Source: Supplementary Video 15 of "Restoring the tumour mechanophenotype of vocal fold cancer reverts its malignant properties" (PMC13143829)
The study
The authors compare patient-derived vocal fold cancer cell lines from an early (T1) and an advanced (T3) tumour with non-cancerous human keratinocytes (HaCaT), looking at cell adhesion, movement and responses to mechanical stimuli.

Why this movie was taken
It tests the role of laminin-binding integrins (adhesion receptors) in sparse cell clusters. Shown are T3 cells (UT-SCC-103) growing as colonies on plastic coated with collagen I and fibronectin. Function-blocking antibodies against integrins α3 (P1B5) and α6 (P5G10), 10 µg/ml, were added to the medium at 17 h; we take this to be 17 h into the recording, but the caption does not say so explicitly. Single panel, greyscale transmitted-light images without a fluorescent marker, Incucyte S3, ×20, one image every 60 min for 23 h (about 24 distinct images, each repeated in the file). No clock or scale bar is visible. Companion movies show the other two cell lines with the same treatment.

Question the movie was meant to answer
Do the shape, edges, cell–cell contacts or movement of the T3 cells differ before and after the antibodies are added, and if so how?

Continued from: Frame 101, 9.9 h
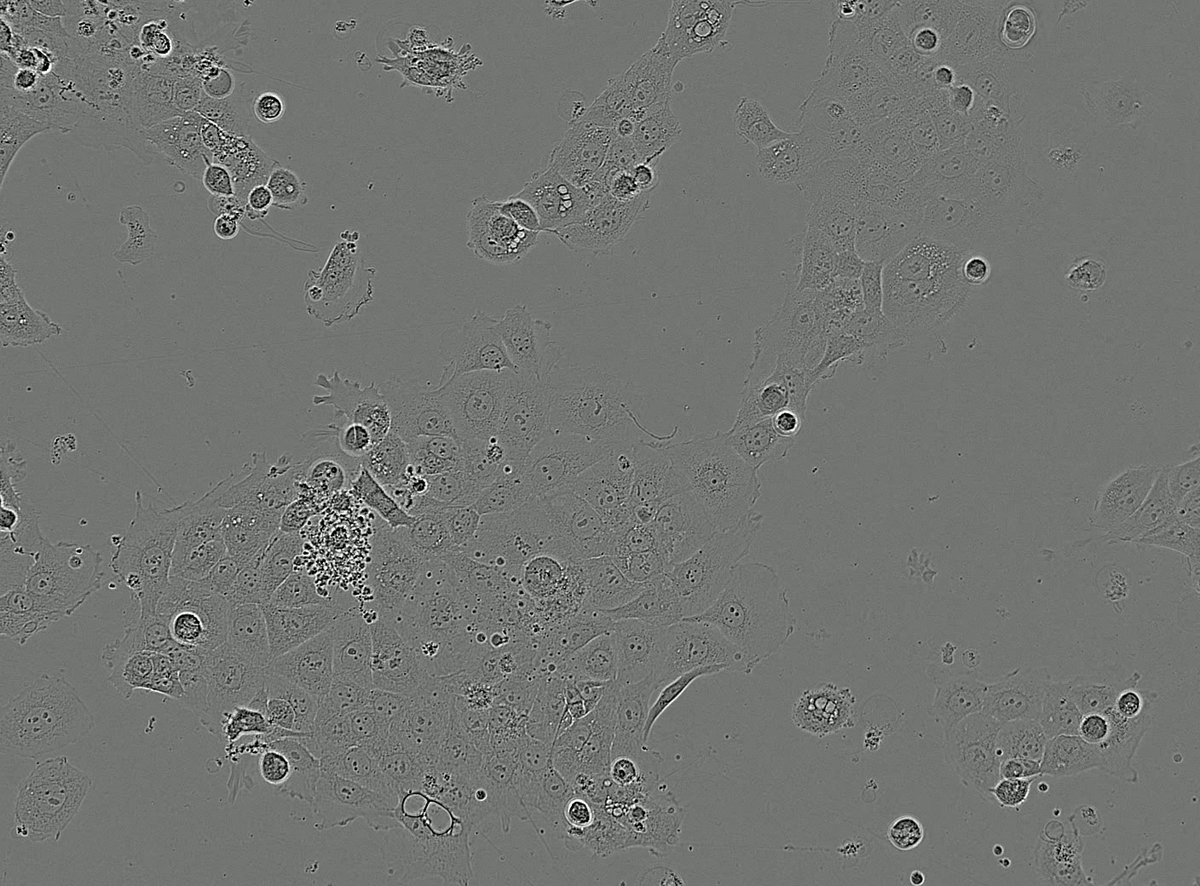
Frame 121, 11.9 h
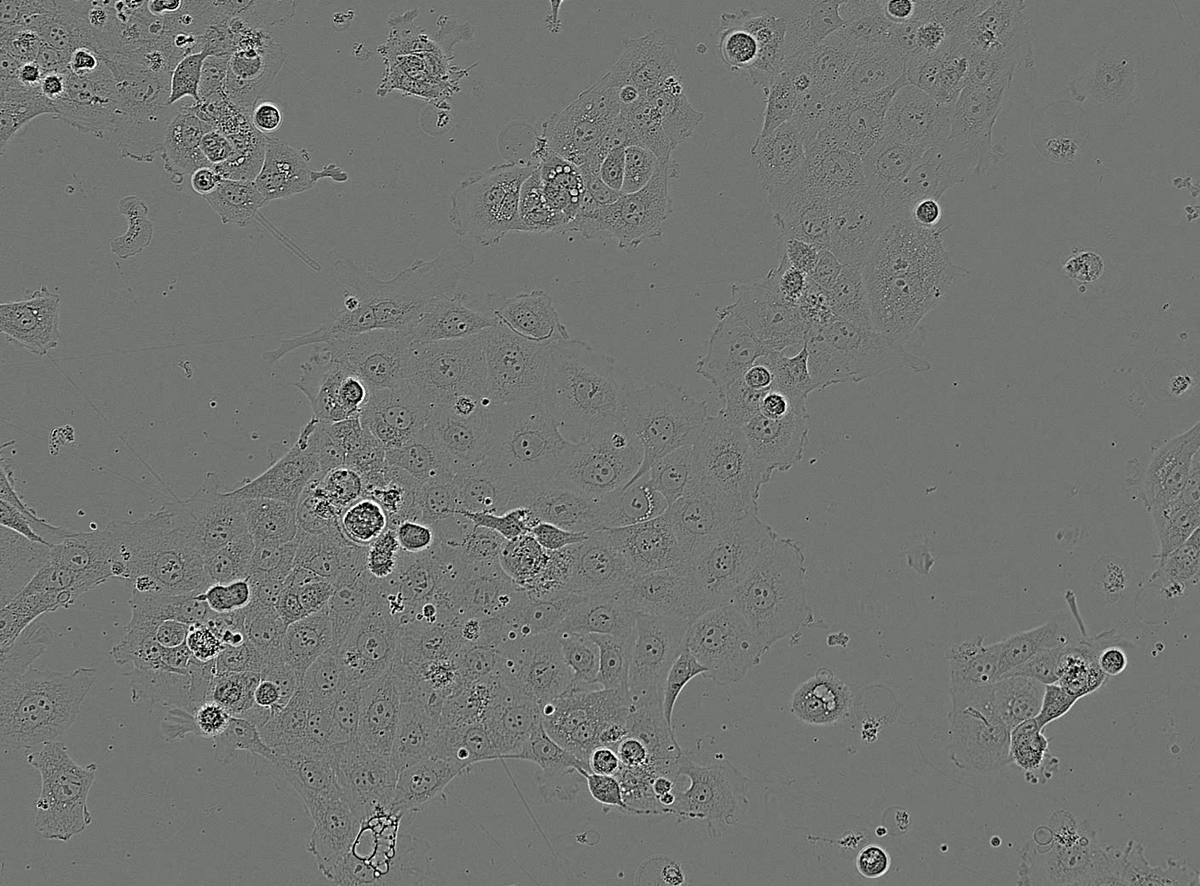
The T3 sheet closes over the site of the collapsed cell, which favours the extrusion reading, though focus and height cannot be judged here. By 10.9 h most fragments have gone, shed or engulfed, leaving a compact granular body, probably the remnant, with narrow neighbours around it. At 11.9 h a round, refractile body persists there among flat, joined cells. One nearby ovoid cell has been replaced by two small, abutting flat cells, consistent with daughters or a respreading pair.

The colony edge cycles again: the fan-shaped lamella retracts into a beaded row of compact cells by 10.9 h, then spread cells replace it. The escaped cell narrows into a tailed crescent, then appears to join the central colony's upper margin as a thin, broad cell, so escape can end in capture by another colony.

In the upper colony, two rounded cells are replaced by a flat pair sharing a sharp junction, possibly post-mitotic. The lower-right cluster contracts into necked bodies, so spreading remains local and asynchronous.

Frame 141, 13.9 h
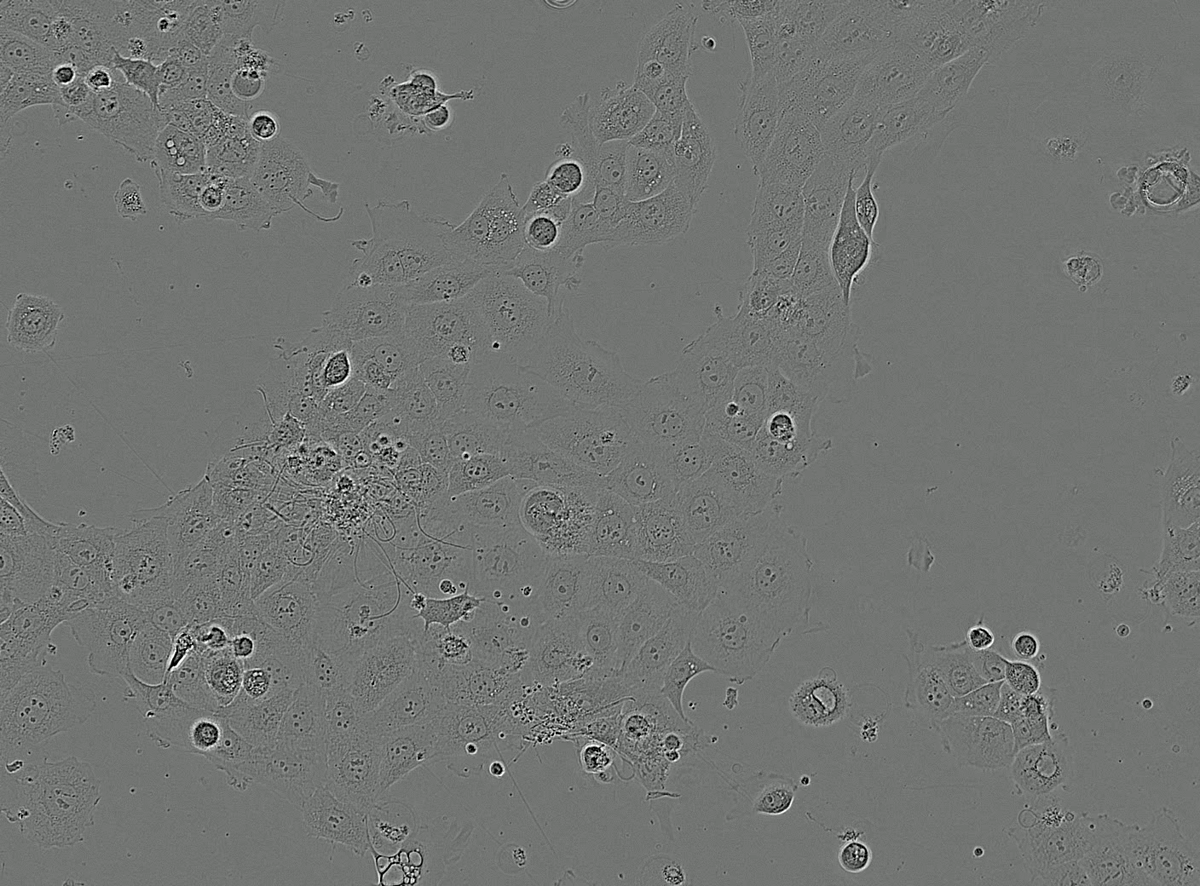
Cell death and sheet repair now run side by side in the T3 colony. The cluster of refractile round cells near the earlier collapse site loses its rounded form by 12.9 h: at least one neighbour seems to respread, while a granular mass remains. By 13.9 h long, curving filaments radiate from it over several cells. Their loops argue against simple taut retraction fibres; they may be membrane strings from a dying cell, as apoptotic cells make elsewhere. At the lower margin, a beaded chain of blebs at 12.9 h becomes scattered fragments, also suggesting disintegration. The surrounding sheet shows no lasting hole.

Adhesion keeps turning over: the upper colony now appears joined to the central one, despite two rounded cells at the junction. The lower-right cluster respreads into polygonal cells, whereas the upper-right colony's large flat cell probably contracts into a spindle within the last hour. A lower-margin cell elongates outward, then apparently detaches. Death, bridging and escape thus all precede the assumed antibody addition.

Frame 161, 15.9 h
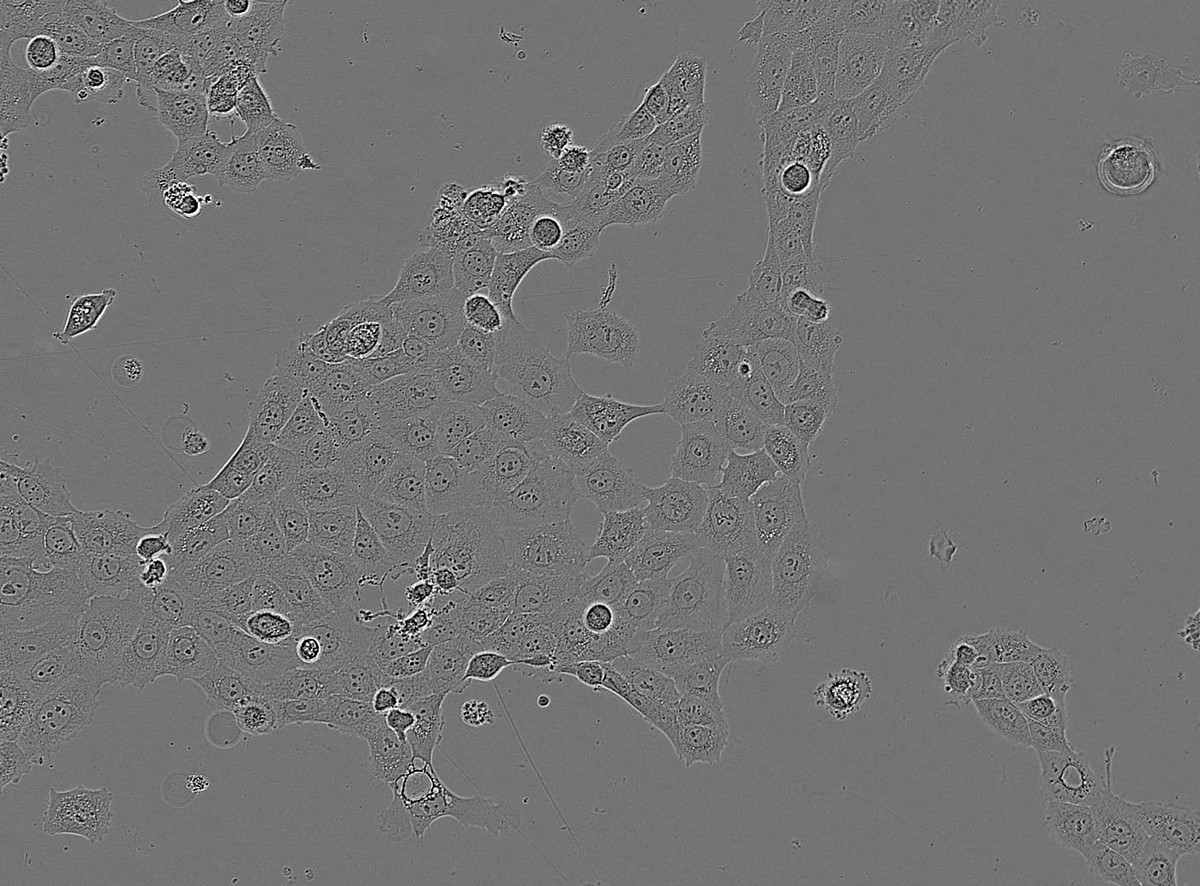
The T3 colonies retract together, unlike the local, asynchronous cycles before. At 14.9 h the central sheet still has broad, thin lamellae, though scattered cells are contracting; by 15.9 h cell cover has fallen from about 57% to 49% of the field, the borders are smooth and concave, the upper-right colony has narrowed to a strand, and rounded gaps have opened along the central colony's right side. Most cells stay flat and joined, so substrate adhesion has probably weakened against persistent tension while cell–cell junctions hold. Sharper nuclei and borders may partly reflect refocusing.

The antibodies are very probably already present. The long filaments and most of the large dying mass have been washed away, and the plate has shifted sideways by the same amount in the companion wells, at this same image. It is the seventeenth, so "17 h" seems to count images, which places the addition between 14.9 and 15.9 h. Integrin α3/α6 blockade would fit this retraction: in other keratinocytes, blocking both abolishes attachment to laminin-332 (PMC3341393). Cooling, fluid shear or fresh medium could contribute, so persistence over the coming hours matters.

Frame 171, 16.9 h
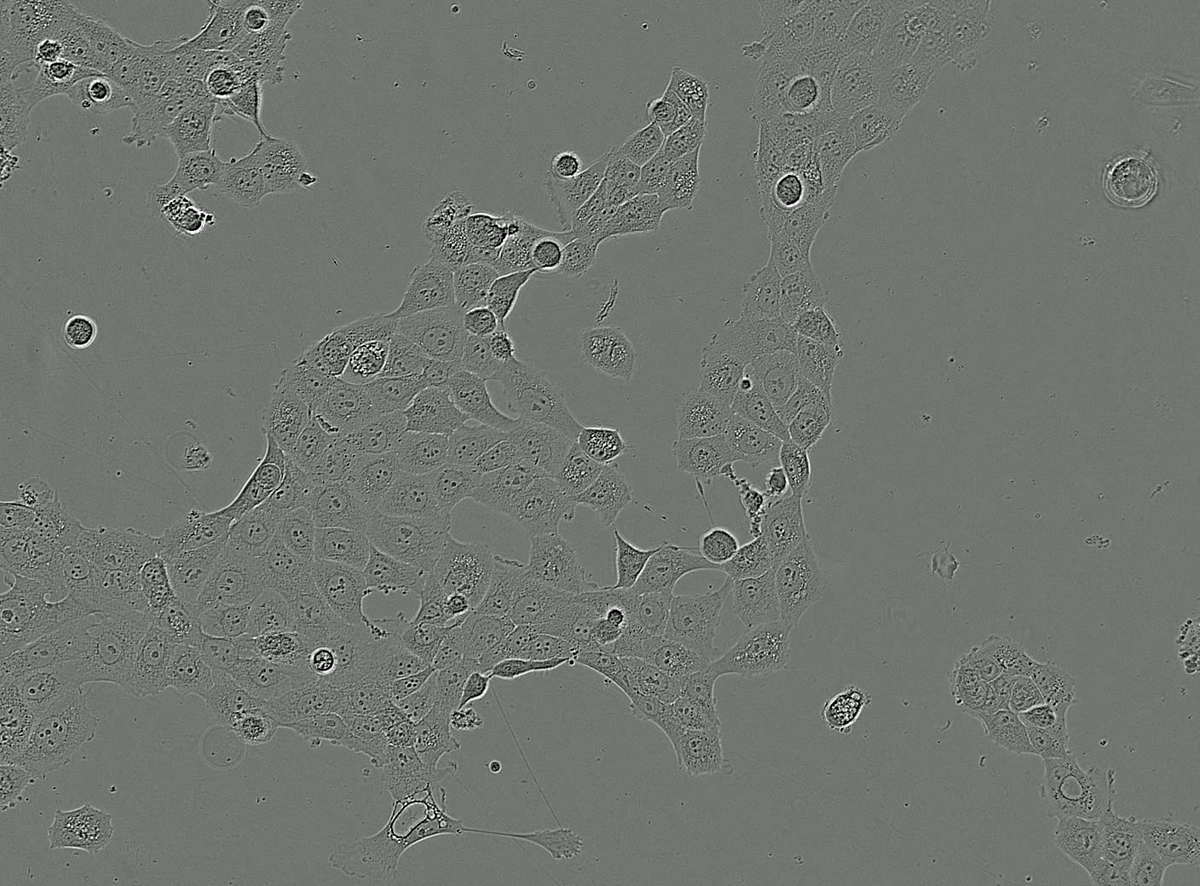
The T3 colonies keep retracting in the first one to two hours of treatment, and the pull now tears the sheet open from within. The wide spindle bridging the central colony to its right limb has rounded up, and the gap there deepens. Cells below it have drawn back, leaving a triangular cell and a round cell trailing a fibre, so the limb is now attached mainly low down. A new oval gap opens inside the sheet, and another where the remains of a second dying cluster lay. Most neighbours stay flat and joined, suggesting that tension is exceeding adhesion locally, not that junctions are failing everywhere. Isolated cells compact too, so weakened substrate adhesion or higher contractility is likelier than junction loss alone.

Edge advance is now the weakest so far: newly covered ground equals only about 4% of the colony area this hour, against roughly 12% per hour before treatment. Less protrusion, as well as retraction, therefore keeps the colonies small, which is what loss of laminin grip would predict. Adhesion still persists locally: the lower vacuolated group has drawn out a long process ending in a fan.

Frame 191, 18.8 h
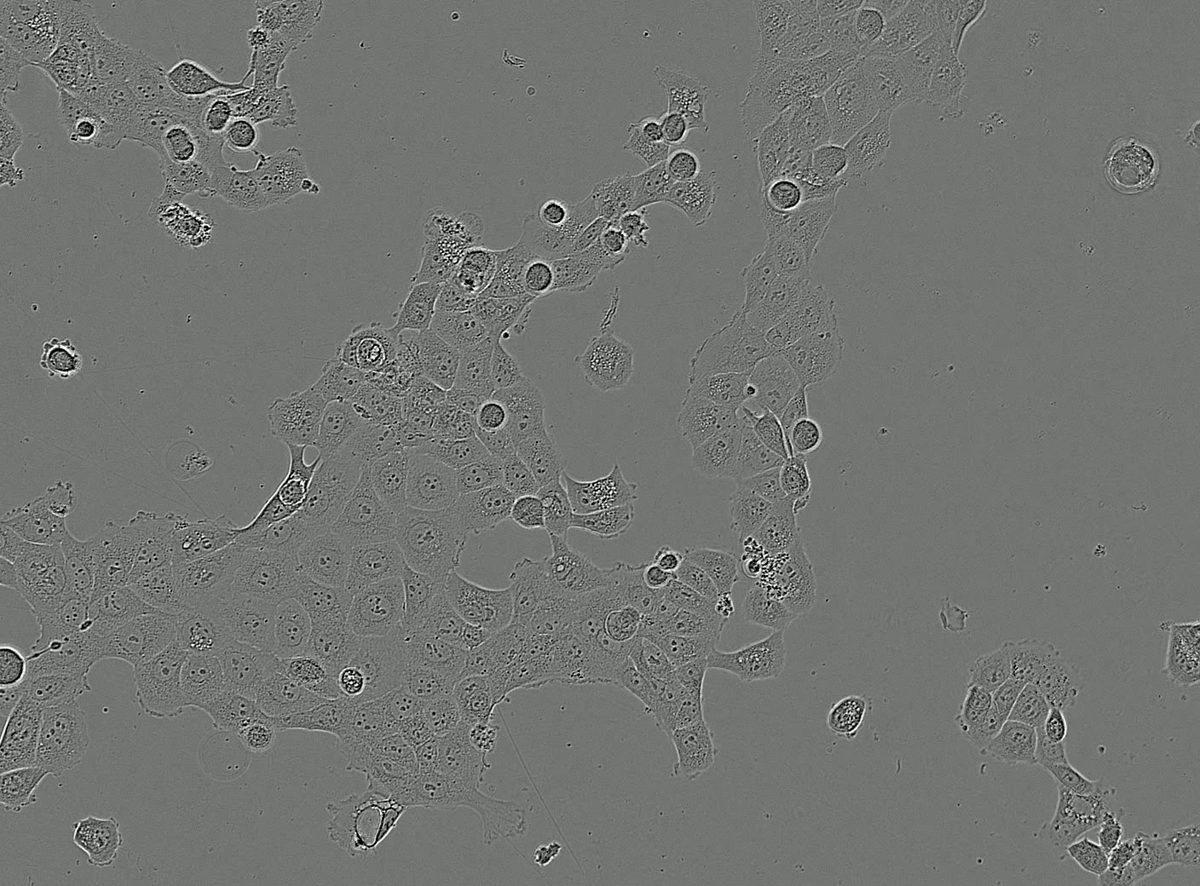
The T3 colonies stay retracted three to four hours after the probable antibody addition, and only the smaller internal tear heals. The opening left by the dying cluster is narrower at 17.8 h and gone by 18.8 h, but the oval gap above it remains, separated from the right-hand cleft by a thin column of cells. Cell cover holds near 46% of the field and edges gain ground at about half their earlier rate, so this contraction outlasts the one-to-two-hour cycles seen before. Local spreading is not abolished: spindles along the lower margin flatten, and the vacuolated group contracts, then respreads with a broad lamella, probably through collagen- or fibronectin-binding integrins, although incomplete blockade is possible.

Tension still breaks weak links. The vacuolated group's long process is lost by 17.8 h, leaving a blebbed body where its fan was. The right limb now barely touches the central sheet and carries a bubbly, probably dying mass.

Several rounded cells look mitotic: the isolated round cell becomes two bodies that later bleb together, while blebbing pairs inside the sheet give way to small flat cells. Rounding here is therefore poor evidence of integrin blockade, and I see no abrupt detachment or scattering.

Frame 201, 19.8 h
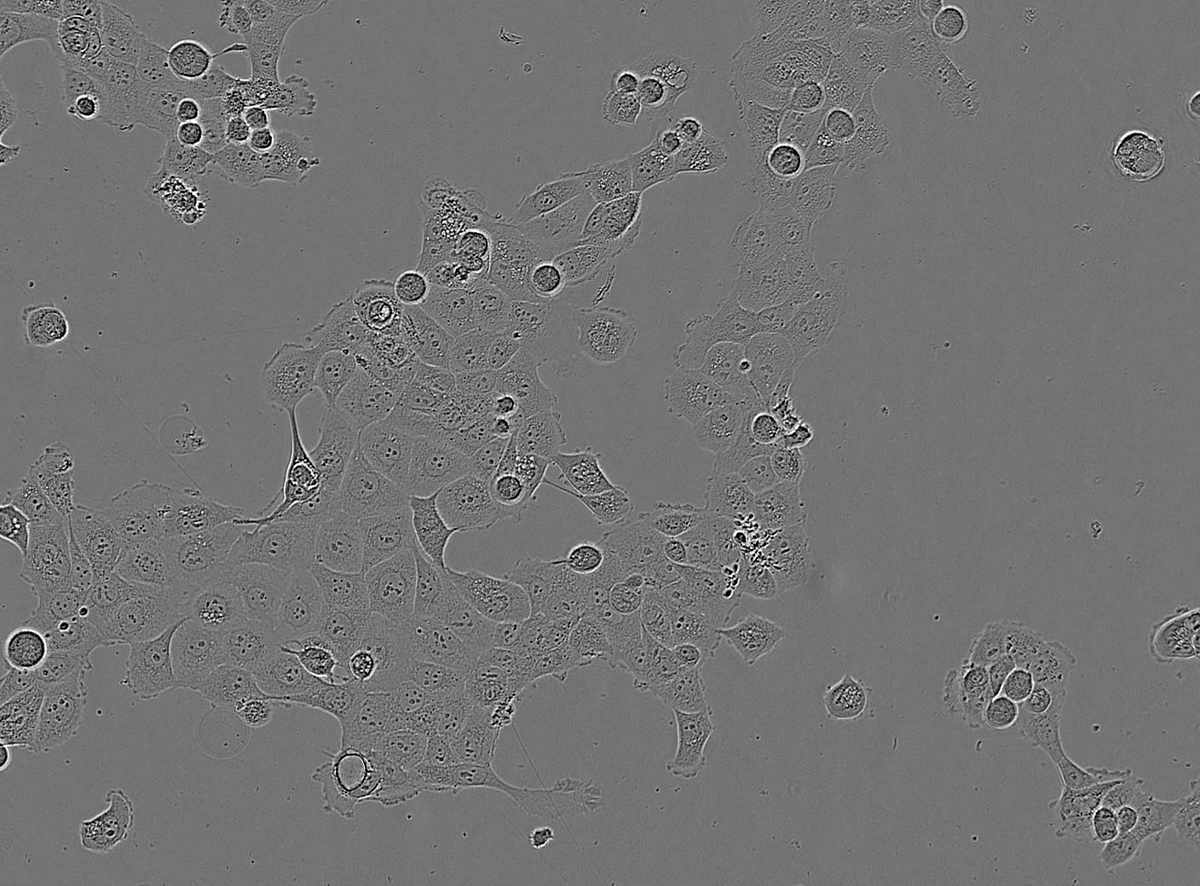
Four to five hours after the probable antibody addition, the T3 edges begin to advance again at about their earlier rate, although cell cover, near 47% of the field, remains low. The right limb rejoins the central sheet around the bubbly mass, which is breaking into fragments among flat cells. Along the facing margin, the colony sends a broad, thin lamella to the edge of an isolated cell, though a junction is not evident. The vacuolated group again extends a fan-tipped process, and round and blebbed cells at the upper margin give way to spread ones.

Tension still opens weak places: the thin column of cells that closed off the oval gap has parted, so the gap now runs into the right-hand cleft. The granular pair pulls outward on thin tethers, an edge cell lining the opened gap narrows into a concave spindle, and a small cluster parts from the upper colony. A round cell within the sheet is replaced by two small blebbing bodies, probably daughters. Protrusion is thus recovering while colonies remain compact. Other integrins probably sustain it, but incomplete blockade or passing recovery from handling remains possible.

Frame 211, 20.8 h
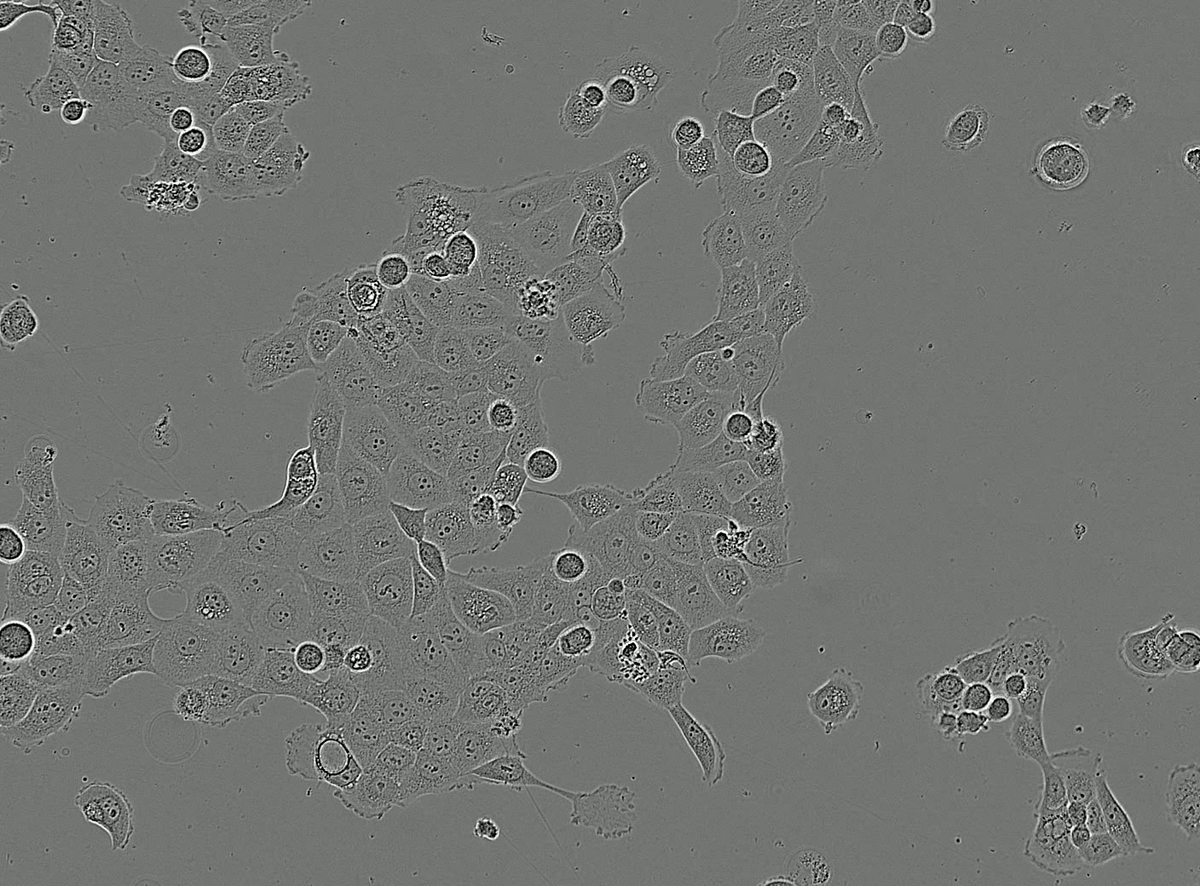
Five to six hours after the probable antibody addition, the T3 cells build new contacts and regain some ground. The isolated cell reached by the lamella has moved against the colony and now shares a sharp border with a margin cell, though junction strength cannot be judged. One cell of the granular pair spreads onto the right limb while keeping a thin tether to the central sheet, bridging the gap; its partner has probably rounded up. The fan-tipped process advances outward on a narrowing neck, so protrusion and substrate attachment persist.

Exchange continues too: cells at the tip of the upper arm part from it and now appear against the neighbouring colony. The long tethered spindle loses its upper strand and shortens.

Death is also visible: a round margin cell is probably the new blebbed mass, and another cell fragments within the lower-right sheet. The sheet stays closed around both, and cells also died before treatment, so an antibody cause cannot be inferred.

